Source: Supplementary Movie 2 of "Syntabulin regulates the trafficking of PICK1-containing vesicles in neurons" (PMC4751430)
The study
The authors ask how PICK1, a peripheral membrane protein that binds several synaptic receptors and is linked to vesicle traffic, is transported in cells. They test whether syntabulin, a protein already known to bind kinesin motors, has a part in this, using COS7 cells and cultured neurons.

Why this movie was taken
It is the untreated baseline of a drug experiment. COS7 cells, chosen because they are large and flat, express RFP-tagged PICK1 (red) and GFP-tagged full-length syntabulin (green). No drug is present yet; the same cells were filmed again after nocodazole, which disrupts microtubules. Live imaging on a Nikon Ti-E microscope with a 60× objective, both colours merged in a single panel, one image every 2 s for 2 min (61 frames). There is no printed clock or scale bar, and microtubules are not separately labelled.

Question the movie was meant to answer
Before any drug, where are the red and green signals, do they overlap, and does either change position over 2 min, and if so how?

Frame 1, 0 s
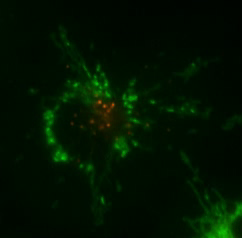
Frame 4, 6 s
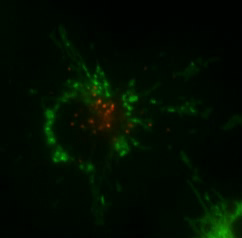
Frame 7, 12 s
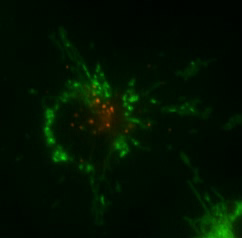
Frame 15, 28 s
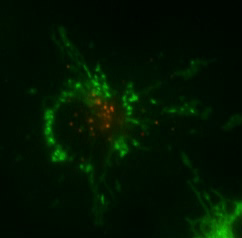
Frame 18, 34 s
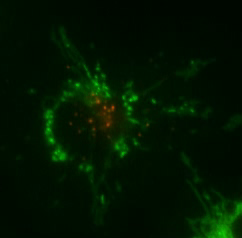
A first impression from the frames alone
One faint PICK1 carrier shuttles repeatedly along one line. A faint PICK1 spot moves out to the outlying patch by 6 s, in at 8-12 s, out at 14-20 s, and in from 30 s with a long run at 50-52 s. Repeated reversal on one line points to a persistent track and opposing motors on one cargo. Established: kinesin-1 and dynein move oppositely on a microtubule. Inference: the carrier may be ferrying or searching between a strand tip and the patch, with switching biased near those two ends. The spot is faint and sampled every 2 s, so identity is not certain throughout.

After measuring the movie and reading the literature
One faint PICK1 spot shuttles back and forth
In one cell, one dim PICK1-labelled spot goes out, back and out again over about 5 micrometres and then runs inward, an example of the two-way vesicle movement that the paper already reports and plots for another spot.

PICK1 sits on small vesicles, and the paper asks whether syntabulin, a kinesin-1 linker, moves them. In this untreated COS7 cell the first reader noticed one dim red spot going back and forth between a thin green strand and a green patch.

What cannot be tested here comes first. Microtubules are not labelled, no motor was blocked, and images are 2 s apart. So the motors, the track and the purpose of the movement are inference.

What is seen is one spot in one cell. A tracker seeded only in the first frame found it in 28 of 28 frames. It goes out by 6-8 s, back by 14 s, out by 22 s, waits, returns by 38 s, waits on the strand, and at 50-54 s runs to the inner cluster. It covers about 5 um, with fast steps near 0.9 um/s on my estimated scale. Few other spots came close, and shuffled frames gave no such track in this open area in 60 runs. Drift was under half a pixel.

Several measurements count against the fuller reading. The spot becomes about 60% brighter at 38 s, so a second vesicle may have taken over, although the first 36 s already contain three of the legs. Early passes lie about 0.9 um to one side of later ones, more than the jitter, so 'one line' is not one fixed track. Only three turns exist; the outer two coincide, which chance would give about 7% of the time, and the inner positions differ. Whole-field counts of reversing tracks are poor evidence: shuffled frames produce more. Reversing tracks were 8 of 95 here, 0 of 74 after nocodazole (p=0.010) and 0 of 28 with the SBD fragment (p=0.20), one cell each, without independence between tracks.

Even so, clear reversing spots appear in 3 of 5 other movies, by kymographs of four spots, and the paper's nocodazole result ties such movement to microtubules in this very cell.

The source paper already says that PICK1 migrates in both directions and plots one reversing vesicle. Movie 2's cell appears in Figure 3C as projections, where this spot is probably part of an unlabelled faint trace. Runs, pauses and reversals are known for vesicles with opposing motors, and reversals at inferred microtubule ends are known in worm axons.

My conclusion: a real example of a behaviour that the paper already reports. Turning at syntabulin sites is unproven.

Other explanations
1. More than one vesicle in succession (about 15%). For: brightness step at 38 s (129 to 206), 2 s sampling. Against: small steps there (2.1-2.4 px), no competing peak within 3-14 px in frames 16-26. Even then, frames 1-19 alone contain the out-back-out-in sequence.
2. Drift, codec or green leakage (under 2%). Against: drift 0.35 px or less, motion of many px, path crosses green-poor ground.
3. Reversal by changing between oppositely oriented microtubules with one motor type (about 15% as mechanism; compatible with a single vesicle). For: lateral offset of passes. Against: nothing decisive. Untested.
4. Passive diffusion (under 3%). Against: successive same-direction steps of 3-7 px and an elongated path (6.9 px along, 1.4 px across).
5. Ferrying or searching between two syntabulin sites (about 7%). For: outer turns coincide. Against: three turns only, inner positions differ, outer turns stop a few px short of the visible patch tail, no transfer of signal tested. Untested.

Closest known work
Nearest: PMC4751430 (source, opened): same proteins, cell type and bidirectional vesicle, with a one-vesicle kymograph of a reversal. Left as new: only this particular vesicle, with more turns.
PMC10662051 (opened, passages): dynein and kinesin-3 on artificial vesicles give runs, pauses and reversals without regulators, and it states frequent reversals are typical in vivo; in vitro, different kinesin.
PMC7710357 (opened, passages): Rab6 vesicles with KIF5B and KIF13B, acute direction switches split into opposite runs; different cargo, motors imaged.
PMC7873188 (opened, passages): worm synaptic vesicle precursors pause and sometimes reverse at inferred microtubule ends; closest to turning at track ends, different cell.
PMC3635866 (opened, passages): live PICK1 BAR-domain puncta near the Golgi; no reversal analysis in the passages read.
PMC9845747 and PMC9452499: search results only, on bidirectional endosome and lysosome motion.

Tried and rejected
Viterbi tracker and line fit failed with invalid values; replaced. A larger shuffle script returned no output; rerun smaller.
Whole-field reversal counts as evidence: rejected. Shuffled means exceed the real counts in movie 2 (15.5 v 8), nocodazole (2.0 v 0) and SBD (4.3 v 0), so linker swaps can create reversals. In green-poor areas real counts are 4 of 40 (movie 2), 0 of 29 (nocodazole), 0 of 21 (SBD). Only the open-area test is specific to this spot (0 of 60).
Syntabulin riding on the spot: green excess 0.30 of background v -0.01 at flanks, green/red 0.83 v 0.40-0.51 for other spots. All red spots show some green in this compressed file and dim spots are noisier, so suggestive only.
Clustering of turns: 3 turns, not testable beyond the 0.07 figure.

